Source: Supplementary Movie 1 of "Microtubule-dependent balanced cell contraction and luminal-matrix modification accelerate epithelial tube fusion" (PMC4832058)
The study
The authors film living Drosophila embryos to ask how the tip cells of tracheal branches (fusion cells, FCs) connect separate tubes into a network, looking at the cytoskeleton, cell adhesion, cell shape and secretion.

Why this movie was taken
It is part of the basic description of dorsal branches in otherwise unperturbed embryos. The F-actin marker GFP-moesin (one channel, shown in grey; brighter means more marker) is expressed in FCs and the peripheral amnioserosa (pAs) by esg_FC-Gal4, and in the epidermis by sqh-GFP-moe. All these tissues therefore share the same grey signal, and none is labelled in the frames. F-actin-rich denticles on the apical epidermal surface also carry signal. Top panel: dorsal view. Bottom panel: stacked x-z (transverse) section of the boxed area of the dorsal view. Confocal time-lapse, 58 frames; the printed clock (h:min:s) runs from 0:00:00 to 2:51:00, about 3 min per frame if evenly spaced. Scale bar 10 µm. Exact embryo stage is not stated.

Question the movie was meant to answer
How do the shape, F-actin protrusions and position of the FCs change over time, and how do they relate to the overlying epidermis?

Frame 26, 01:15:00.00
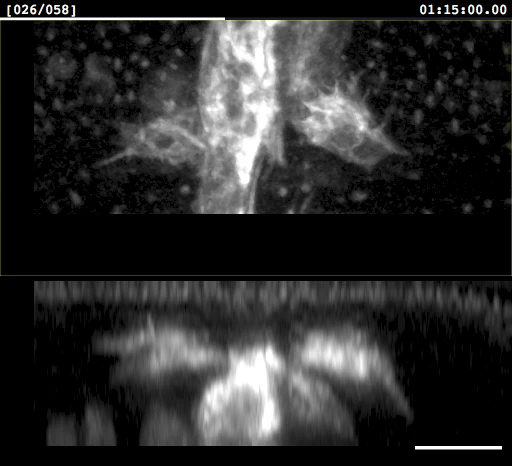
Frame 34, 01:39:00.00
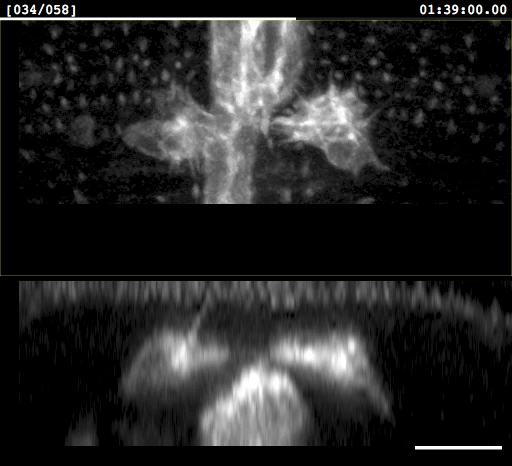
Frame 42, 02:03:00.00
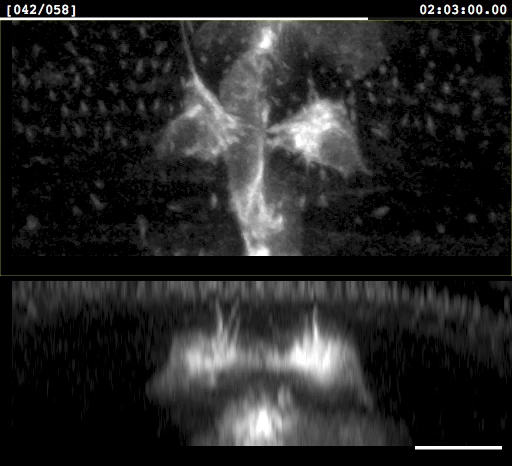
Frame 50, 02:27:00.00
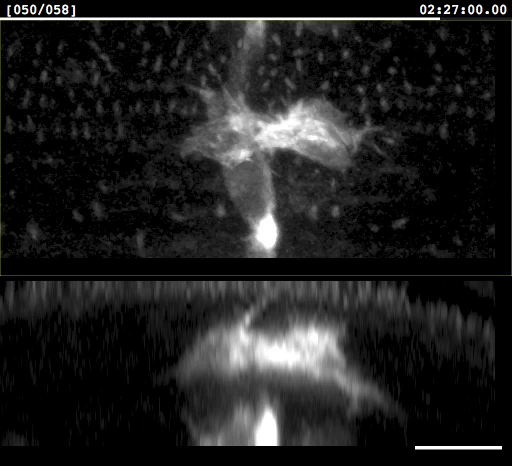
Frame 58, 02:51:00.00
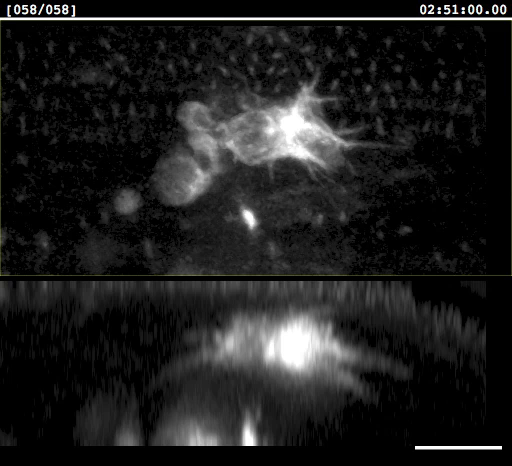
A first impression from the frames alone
FC pair shortens in two phases: rears draw in while the tips pause, then the joined pair compacts. Seen: from about 1:39 to 2:00 the FC tips stay roughly 4-5 µm apart while the combined outer span falls (about 27 to 22 µm). After contact the pair shortens again to about 17 µm by 2:36. Inference: the cells reel in their bodies, and perhaps their stalks, before any partner is there to pull on, so the first phase would need another anchor (dorsal spikes, matrix or cell-autonomous contraction). Established: actomyosin is a general candidate for such shortening, and the notes record that dominant-negative myosin stalls FC junction approach. The pre-contact pause may be a distinct step (anchoring, searching, or waiting for the pAs to clear). The alternative is cells rounding or tilting in projection.

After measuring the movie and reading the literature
Tracheal tip cells: mostly approach, then contract
In the movie in question two tracheal tip cells mostly move together before joining and then contract, but another movie shows one cell seeming to draw in its rear while only thin filopodia bridge the pair, so an early shortening step cannot be ruled out.

Two fusion cells, one from each side, travel under the epidermis, touch at the midline and contract to join two tubes. The first reader proposed an early phase in which each cell reels in its rear while the tips pause, before a partner is available.

No available movie tests the cause: none labels a single cell's membrane through the approach, cuts an anchor, or inhibits myosin acutely before joining. What follows is shape measurement in few cells.

In the main movie (one pair) the outer span falls as stated, 26.5 to 22.8 to 16.9 µm. The tips do not pause in frames 34-41; the gap closes by 0.38-0.45 µm per frame, and neither bright body shortens significantly at the two thresholds that resolve the tips. Against this, lower thresholds show span falling faster than the gap closes, from a faint rear margin, and model comparison favours changes of rate, including one near contact at one threshold. A halt between two phases is not seen.

Other movies disagree. In Movie 2 the authors traced one cell. Just before joining it holds at about 10.5 µm while the pair draws together; it shortens only from about minute 58. It had also shortened much earlier, during migration, and its leading edge stays nearly still around minutes 49-62. In Movie 3, measured after my first draft, gap closure slows and the right cell's visible length falls in frames 91-125 while bodies remain several µm apart, in both actin and microtubule channels. Filopodia already bridge the pair from about frame 66. The marker there also fills neighbouring tracheal cells and the rear fades, so this edge may not belong to the fusion cell.

With dominant-negative myosin (one pair) the outer junctions approach from 24.2 to 10.8 µm, then stall near 6.4. This fits the paper's contraction after contact, but cannot exclude partial inhibition or say whether the cells shortened on the way.

The paper already separates migration from deformation, with similar control speeds (Fig. 2i), and shows contraction, filopodial contact and compaction. Supp. Fig. 1A shows thin strands joining separate bodies. A companion study has dorsal closure carrying the tips to the midline; denticle tracking gives only about 1 µm convergence here, so cells must also advance.

I favour approach at nearly constant body length followed by contraction, about 55%, for this pair only. The main alternative, about 30%, is that shortening starts on filopodial contact. That would remove the need for a non-partner anchor, and it is the one point worth testing.

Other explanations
B. Filopodial linkage lets rears draw in before bodies join; about 30%. For: in Movie 3 filopodia bridge the pair from about frame 66, before the rear withdraws; E-cadherin sits on filopodia and accumulates from about 15 µm separation; Supp. Fig. 1A shows thin actin strands joining separate bodies. Against: 0 of 1 in Movie 2, 0 of 2 at thresholds 80-100 in Movie 1; Movie 3's btl driver also labels stalk and terminal cells, the rear fades and length falls abruptly near frames 91-101 at high thresholds, so the withdrawing edge may not be the FC's.
A. Rears reel in against a non-partner anchor (spikes, matrix), the first reader's idea; about 5%. For: low-threshold rear movement. Against: where shortening is measured most clearly (Movie 3) the partner is already touched by filopodia. Never tested by cutting.
C. Tilt or fading of a sloping rear; about 10% as the whole cause of the residual. For: a deeper band gives about 30 µm at frame 34 and slopes vary with threshold. Against: span trend survives all thresholds.
D. Drift or splicing: drift cancels in span and gap; no duplicates.

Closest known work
PMC4832058 (source, opened): nearest. Migration, filopodial contact, then myosin-driven contraction with distance plots. Left as new: only the timing of rear withdrawal relative to filopodial versus body contact.
PMC5117212 (opened, passages): branch tips stay fixed in the dorsal epidermis and dorsal closure brings them to the midline; FCs contact by filopodia, then compact. No length or gap series in the passages read.
PMC13260368 (opened, passages): trunk and epidermis coupled through shared matrix; trunk cells, not FCs.
PMC7729023, PMC5028017 (search abstracts only): branch elongation by shape change and intercalation; dorsal trunk lumen formation.

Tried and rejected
Half-maximum tip finding: valley moves with midline haze; crashed at frame 45. Before that it gave right-body length 13.3 to 8.7 µm over frames 28-35, which is against my reading but driven by the moving valley. Thresholds 45/60 reject for tips, kept for span. Absolute speeds rejected for drift. Waist-based L-C/C-R fails after frame 49. Red-line detection in Movie 2 patchy; coloured bars used, calibrated on the printed 9.74 µm (frame 46: 10.8, printed 10.88). Movie 3 early frames (before about 30) misassign tips in some channels and were not used for tau. My earlier report counted contraction in 4 of 4 sequences and called Movie 3 inconclusive by eye; both corrected here. Checks failed because the folders were not yet open.

